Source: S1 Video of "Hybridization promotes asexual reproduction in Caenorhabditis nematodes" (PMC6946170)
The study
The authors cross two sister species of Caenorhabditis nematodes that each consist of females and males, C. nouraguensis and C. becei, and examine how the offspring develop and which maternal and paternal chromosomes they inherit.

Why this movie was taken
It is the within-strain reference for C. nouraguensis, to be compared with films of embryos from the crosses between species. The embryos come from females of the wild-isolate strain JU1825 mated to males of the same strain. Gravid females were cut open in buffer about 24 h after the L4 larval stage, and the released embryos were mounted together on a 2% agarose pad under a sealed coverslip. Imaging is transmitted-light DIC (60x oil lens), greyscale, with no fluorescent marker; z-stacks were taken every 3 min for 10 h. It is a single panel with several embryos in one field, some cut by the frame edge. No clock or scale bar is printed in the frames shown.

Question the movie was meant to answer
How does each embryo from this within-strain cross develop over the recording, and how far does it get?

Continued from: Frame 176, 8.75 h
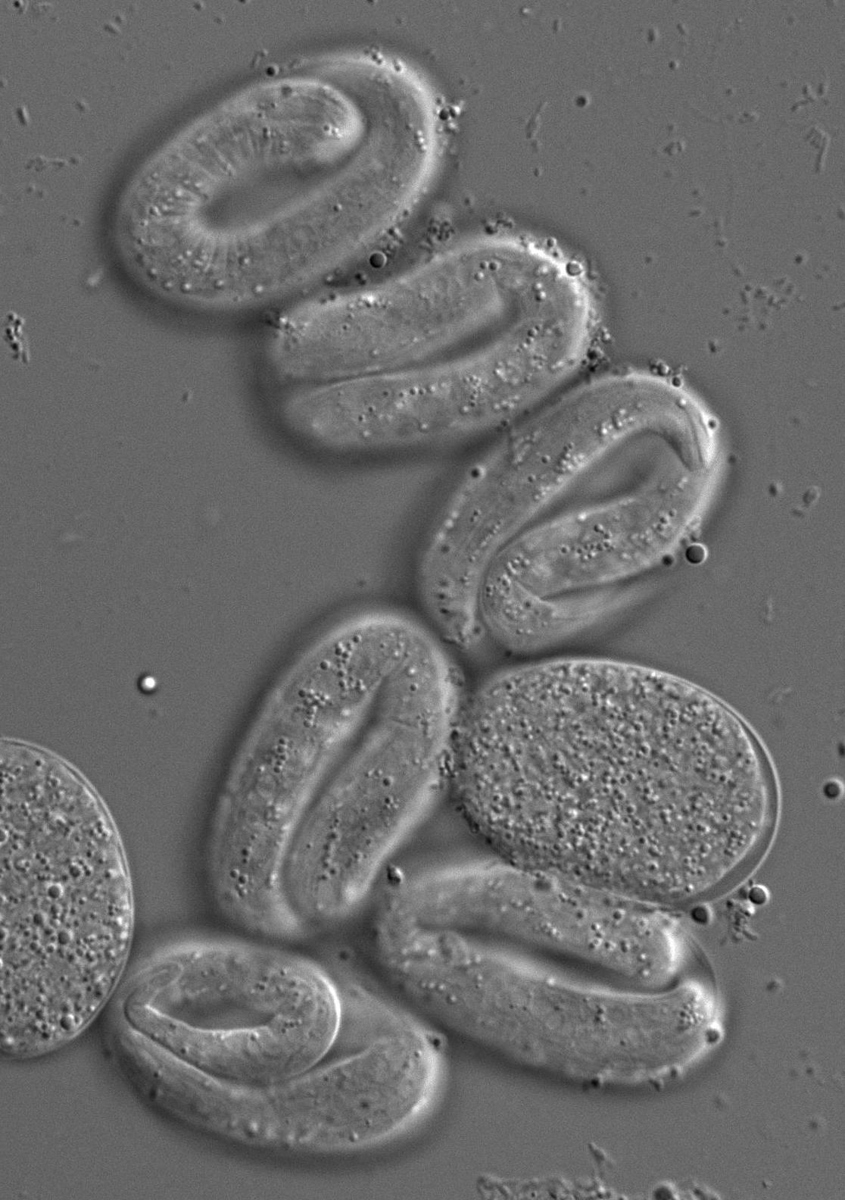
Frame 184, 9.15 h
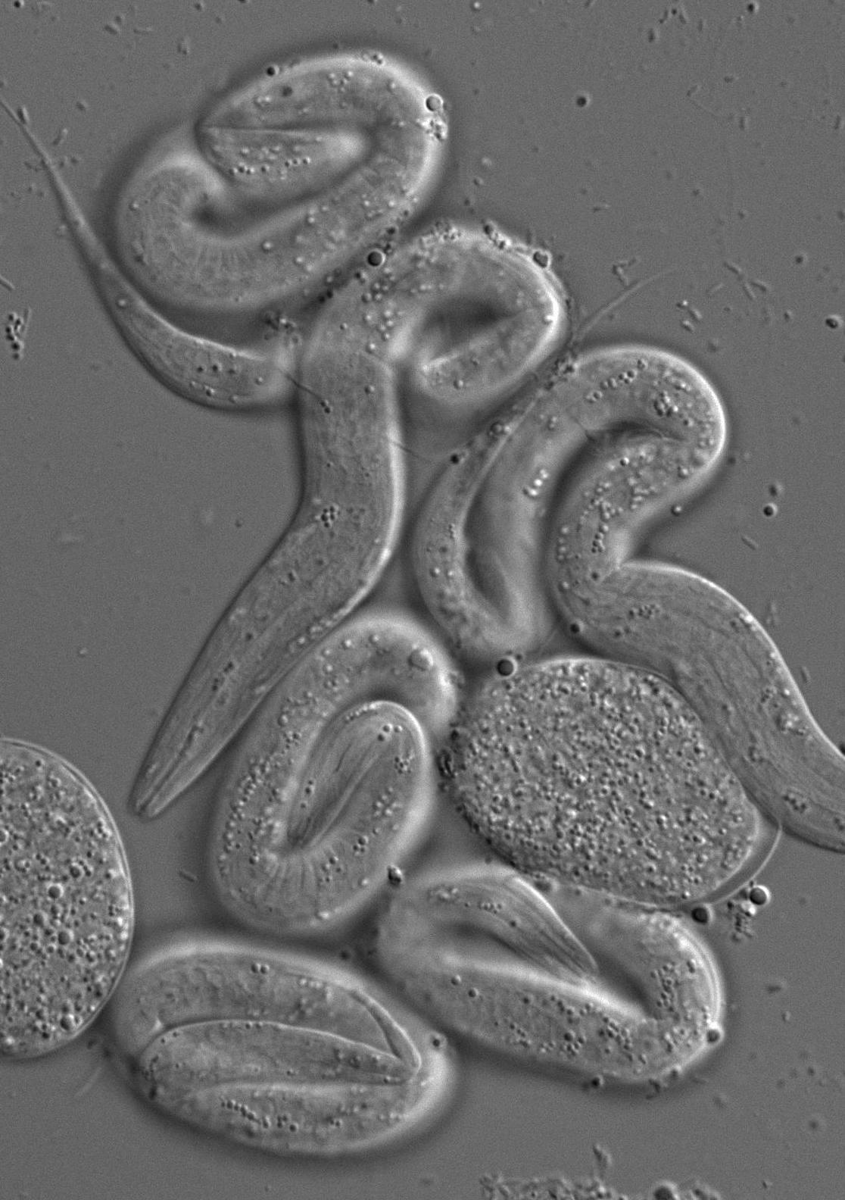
The two leading embryos are hatching, so within-strain development can run through to a freely moving first-stage larva. Both are still folded inside their shells at 9.00 h. By 9.05 h the third embryo of the upper chain has pushed its head and much of its front body out past its neighbour, and it reaches further by 9.10 h, while the second embryo is still folded. By 9.15 h the third has swung its head away past the granular egg, and the second has emerged too, with a slender, whip-like tail now visible. Hind or middle parts of both still curl where the shells were.

In *C. elegans*, secreted proteases weaken the eggshell and muscle-driven movement helps the larva break through. Such sudden exit after hours of turning fits that, though no shell tear is resolved.

Paired lines at the head tip of the third larva as it emerges, and of the second at 9.15 h, are probably the mouth lining, supporting the earlier pharynx and mouth reading for some narrow ends. The other four keep turning inside their shells, and the granular eggs remain uncleaved.

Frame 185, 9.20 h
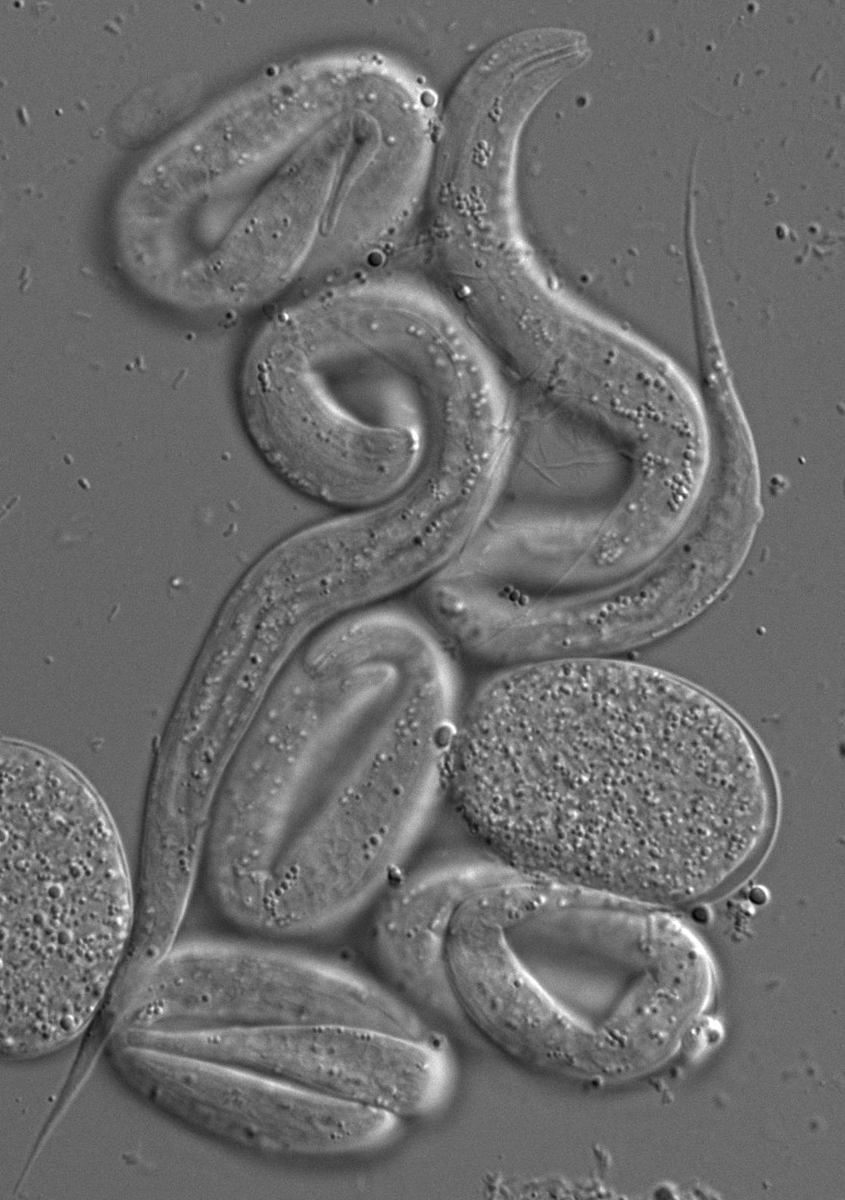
The two hatchlings are now crawling as free larvae, with body-wall muscle, and presumably the motor neurons driving it, bending the whole body rather than just shuffling folds inside a shell. Within 3 min both have taken new positions: one head, marked by the paired lines of its mouth lining, lies beside the topmost embryo, and that larva's body doubles back on itself so that its whip-like tail points the same way as its head. The other larva curls its blunt front end near the old hatching site and trails its tail past the lowest embryo. They have moved too far between frames to say safely which came from which shell.

Fine creases inside the first larva's body loop are probably collapsed eggshell or its inner envelopes left behind, though no tear is visible. Rows of round granules along both trunks probably mark intestinal cells and their stores.

The other four embryos have refolded but remain enclosed, consistent with their later start in morphogenesis. The granular eggs are still uncleaved.

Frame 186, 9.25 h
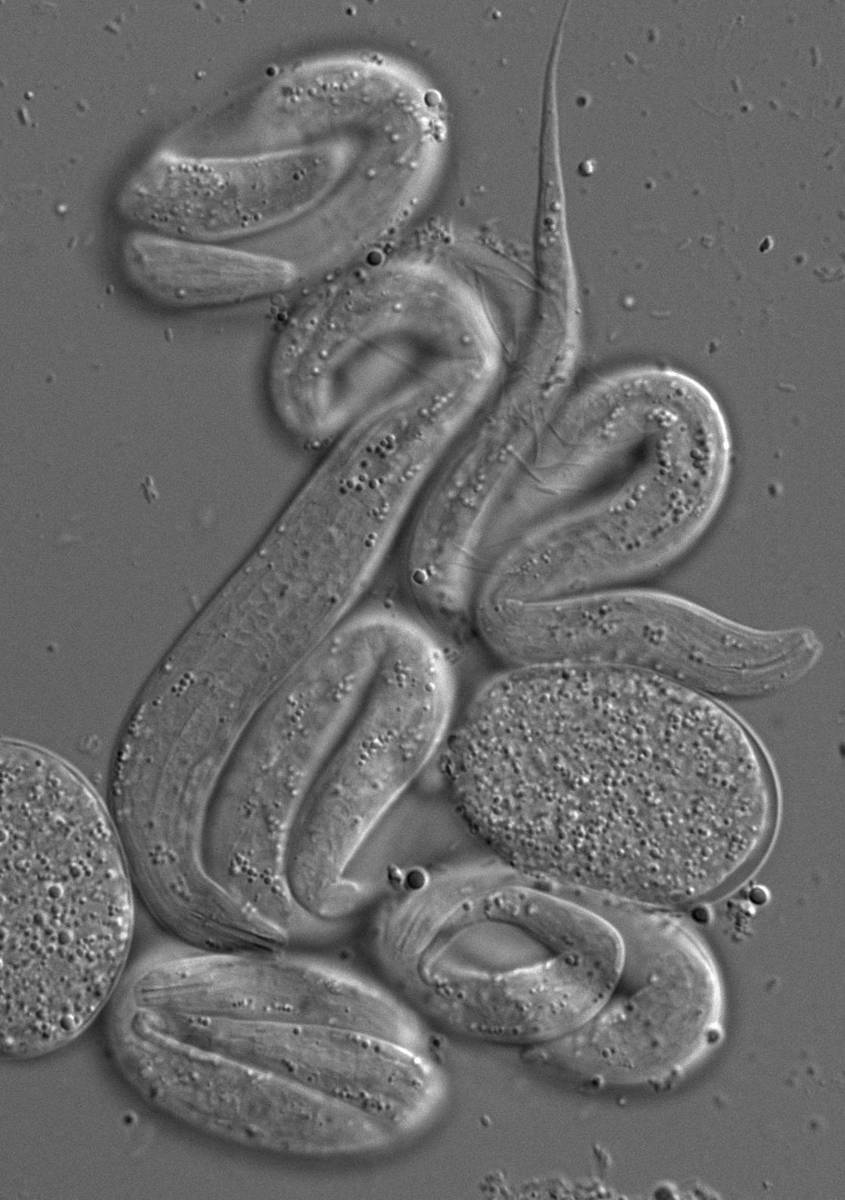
The two hatched larvae keep crawling vigorously, and each now appears to lie with head and tail roughly exchanged. The larva beside the complete granular egg points its blunt head away from the group, while a whip-like tail extends up past the topmost embryo. The other lays its head, with fine lengthwise lines probably from the mouth lining and pharynx, against the lowest embryo, where a tail lay 3 min ago. Turning this far requires deep bends, so body-wall muscle works along the whole length, presumably under motor neuron control. Frames 3 min apart cannot show whether they crawled forward, reversed or swapped places.

The creased sheets stay near the hatching sites while the bodies move past, which strengthens the reading of collapsed eggshell or its inner envelopes.

The other four embryos refold again, most obviously the topmost, so their muscles are active, but none has clearly left its shell. The granular eggs remain uncleaved.

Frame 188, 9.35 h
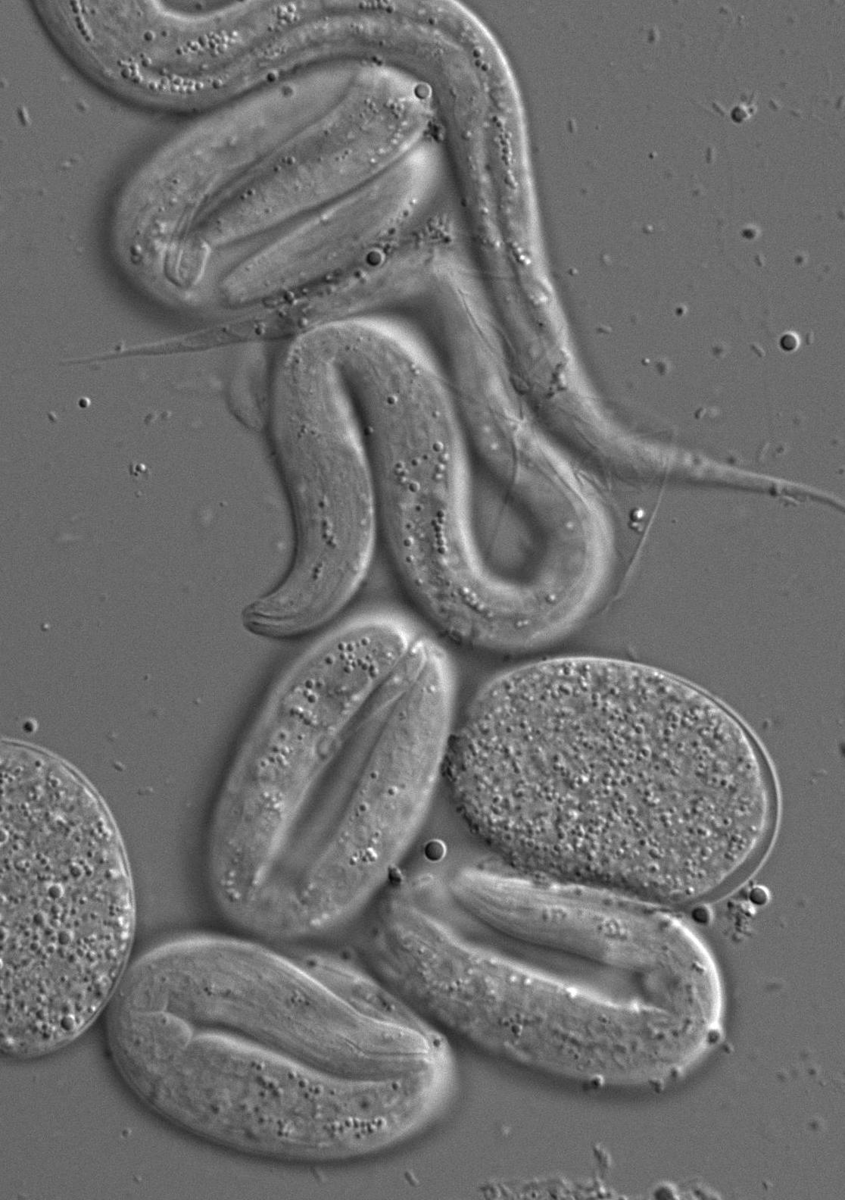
The two hatched larvae have switched from coiling around each other to travelling, and one is now leaving the brood. At 9.30 h both still bend near the old shells; by 9.35 h one has wrapped its trunk around the topmost embryo, its front presumably beyond the frame and its whip-like tail trailing behind. The other forms smooth alternating bends, with its head beside the remaining embryos and its tail trailing under the topmost one. This fits dorsal and ventral muscles contracting in antiphase, probably under motor neuron control. A lengthwise line between granule rows in the departing larva is probably its gut lumen.

With the bodies partly withdrawn, thin sheets with a free edge stay behind, further supporting discarded eggshell or inner envelopes.

The other four embryos refold but remain enclosed. The topmost now shows a short, paired-walled structure at one body end, probably its mouth lining. The granular eggs remain uncleaved.

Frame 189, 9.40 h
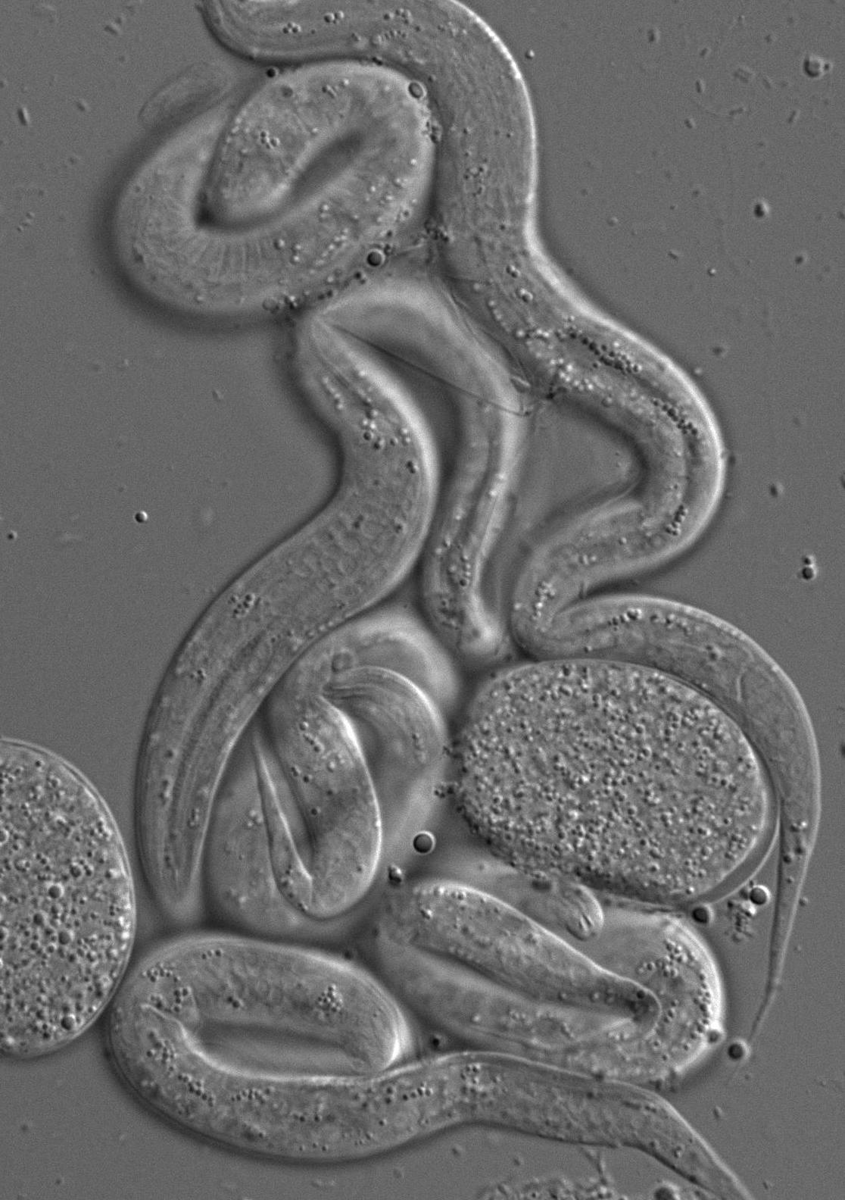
The lowest embryo is now hatching, so a third sibling has reached larval life, again suddenly after prolonged turning. At 9.35 h its whole body was folded in the shell. By 9.40 h a long trunk length with granules, probably intestinal stores, projects past the lower neighbour and tapers beyond the frame, while the rest stays coiled at the shell site. Which end came out first is unclear.

The larva I described as leaving has instead brought more of its body back among the brood: its tail tip now curls around the complete granular egg, while its other end still lies beyond the frame. It probably reversed, though the turn itself was not captured. The other larva has advanced its head past the neighbouring embryo, and its lengthwise lines there are probably pharynx.

The other three embryos refold inside their shells. In the topmost, transverse creases reappear along its bend, fitting buckled epidermis or cuticle. The granular eggs remain uncleaved.

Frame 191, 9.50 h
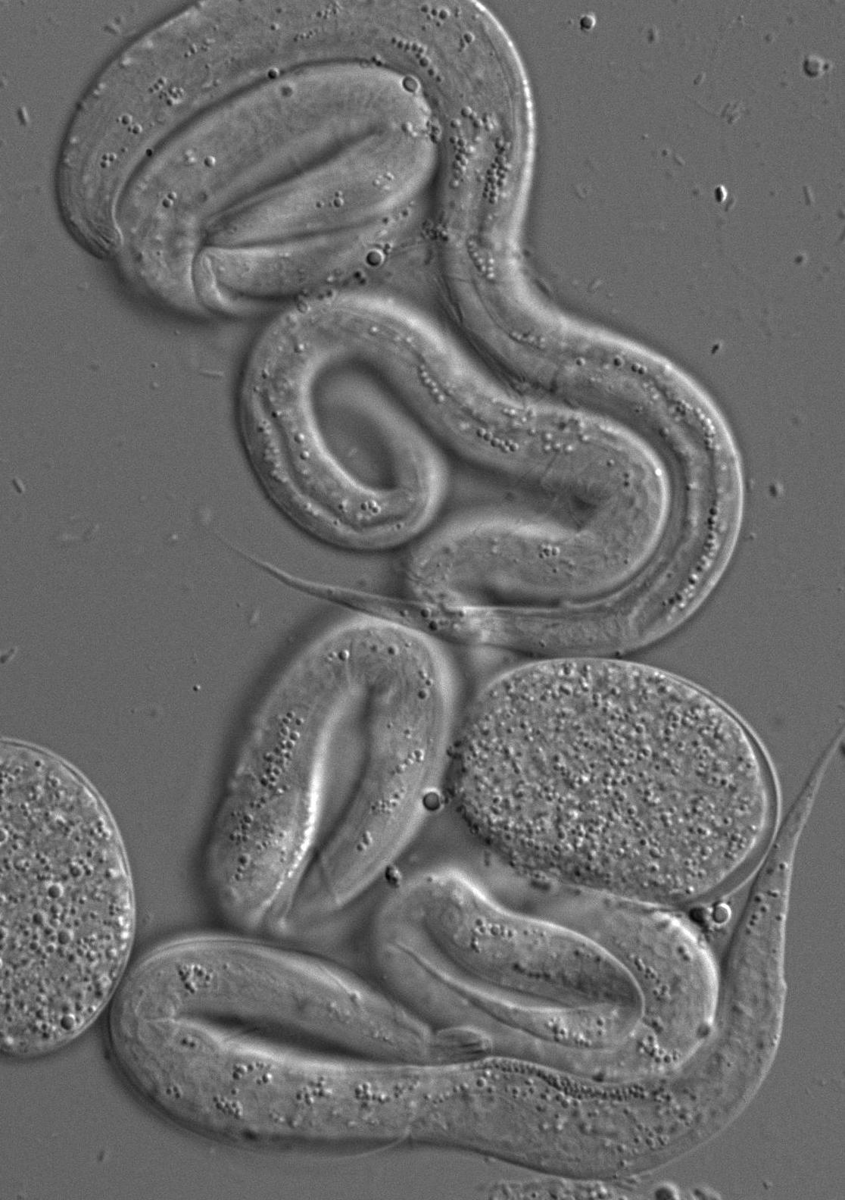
The lowest animal is leaving its shell tail first: the length that emerged by 9.40 h now ends in a whip-like tail beside the granular egg. Its other end, still folded back at the shell site, shows fine paired lines, probably mouth lining, and by 9.50 h reaches past the old shell margin. Either end may therefore be able to exploit the opening, with body-wall muscle supplying the push.

The first two larvae keep crawling. One wraps its blunt, probable head end around the topmost embryo and draws its tail away from the granular egg, which fits forward travel. The other has turned end for end by 9.45 h: a narrowing trunk with a clear gut lumen, probably its hind part, now stretches past the cut-off egg where its head region lay 3 min earlier, while its other end coils near the old shells. By 9.50 h that narrow part has been drawn back into tight bends there. If it is the tail, the withdrawal fits forward crawling rather than backing up. Sheets stretched between the bodies at 9.45 h support flexible shell remnants.

The other three embryos refold but remain enclosed; the granular eggs stay uncleaved.

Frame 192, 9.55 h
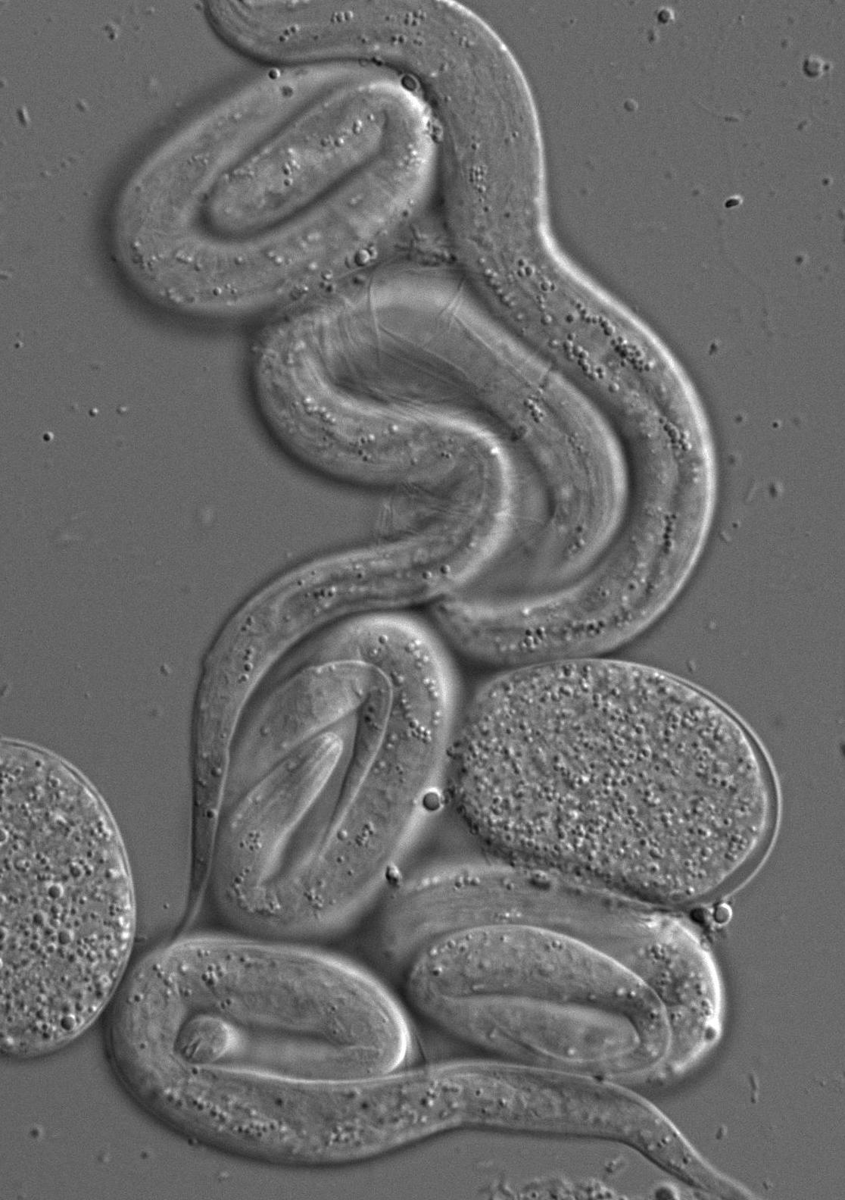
The lowest animal is still freeing itself, and the latest bends have not helped: its probable head, which reached past the old shell margin at 9.50 h, is now a blunt tip tucked back inside the coil at the shell site. Its emerged trunk meanwhile swings its tail away from the granular egg. Body-wall muscle is therefore producing large bends without steady outward progress, so escape looks intermittent here.

The first two larvae rearrange again. The one around the topmost embryo unwraps its front, and thicker trunk lies where its tail tapered before, suggesting that it backed up. A whip-like tail now stretches down beside the middle embryo, but the bodies overlap too closely to assign its owner safely. Creased sheets span the loops of these moving bodies, strengthening the flexible-shell-remnant reading.

The other three embryos refold but remain enclosed; the middle one shows a tapered end with lengthwise lines, possibly pharynx or mouth lining. The granular eggs stay uncleaved.

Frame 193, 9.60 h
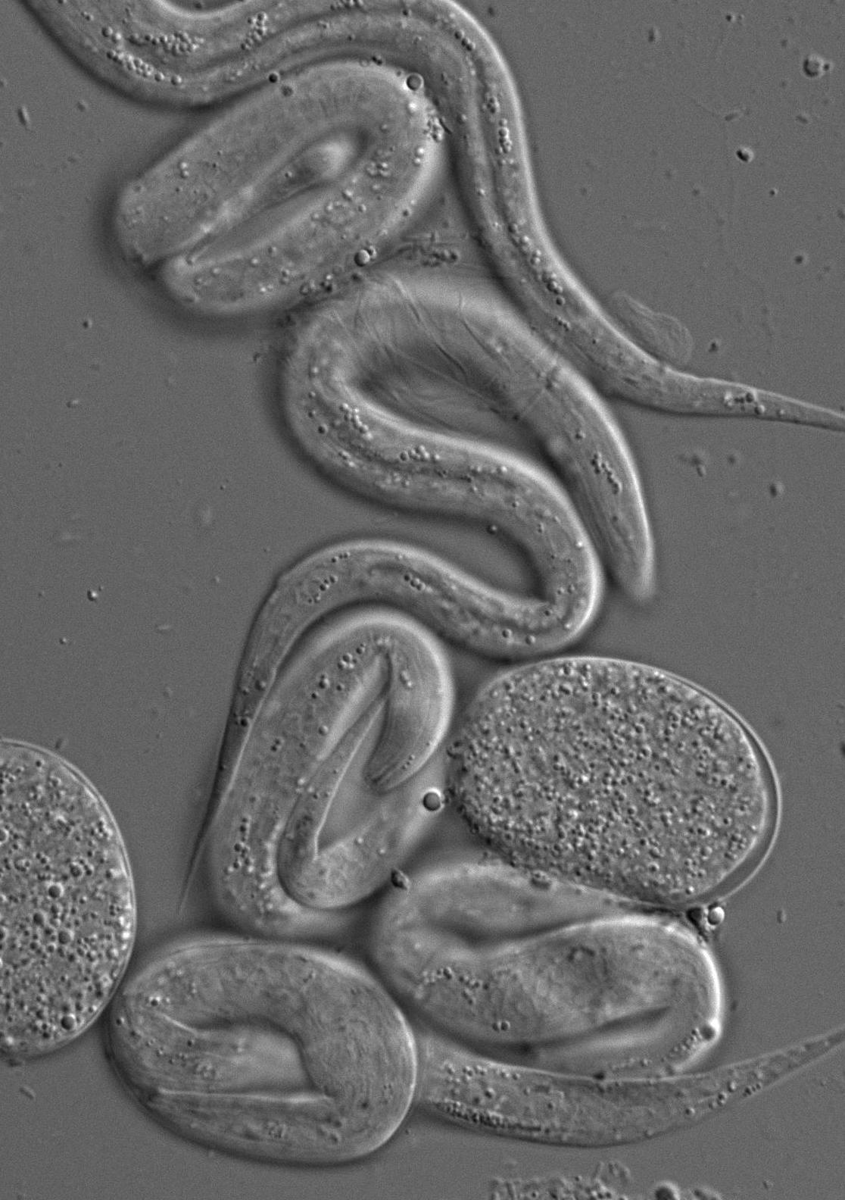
The two free larvae are separating, which settles which tail belongs to which. The one beside the topmost embryo has probably crawled forward: its trunk no longer wraps round its sibling, more of its body lies toward or past the frame edge, and its tapering tail now trails freely to the other side. Its unseen head keeps the direction inferred.

The other larva can now be traced end to end, so the whip-like tail beside the middle embryo is its own. Its blunt probable head has straightened, with lengthwise lines fitting pharynx, while its trunk keeps alternating bends. Its head region passes beneath creased sheets with an edge crossing the body, so it may still be threaded through a shell remnant.

The lowest animal swings its free tail upward, but its front stays coiled at the shell site; these bends still do not free it. The other three embryos refold without clearly emerging. The granular eggs remain uncleaved.

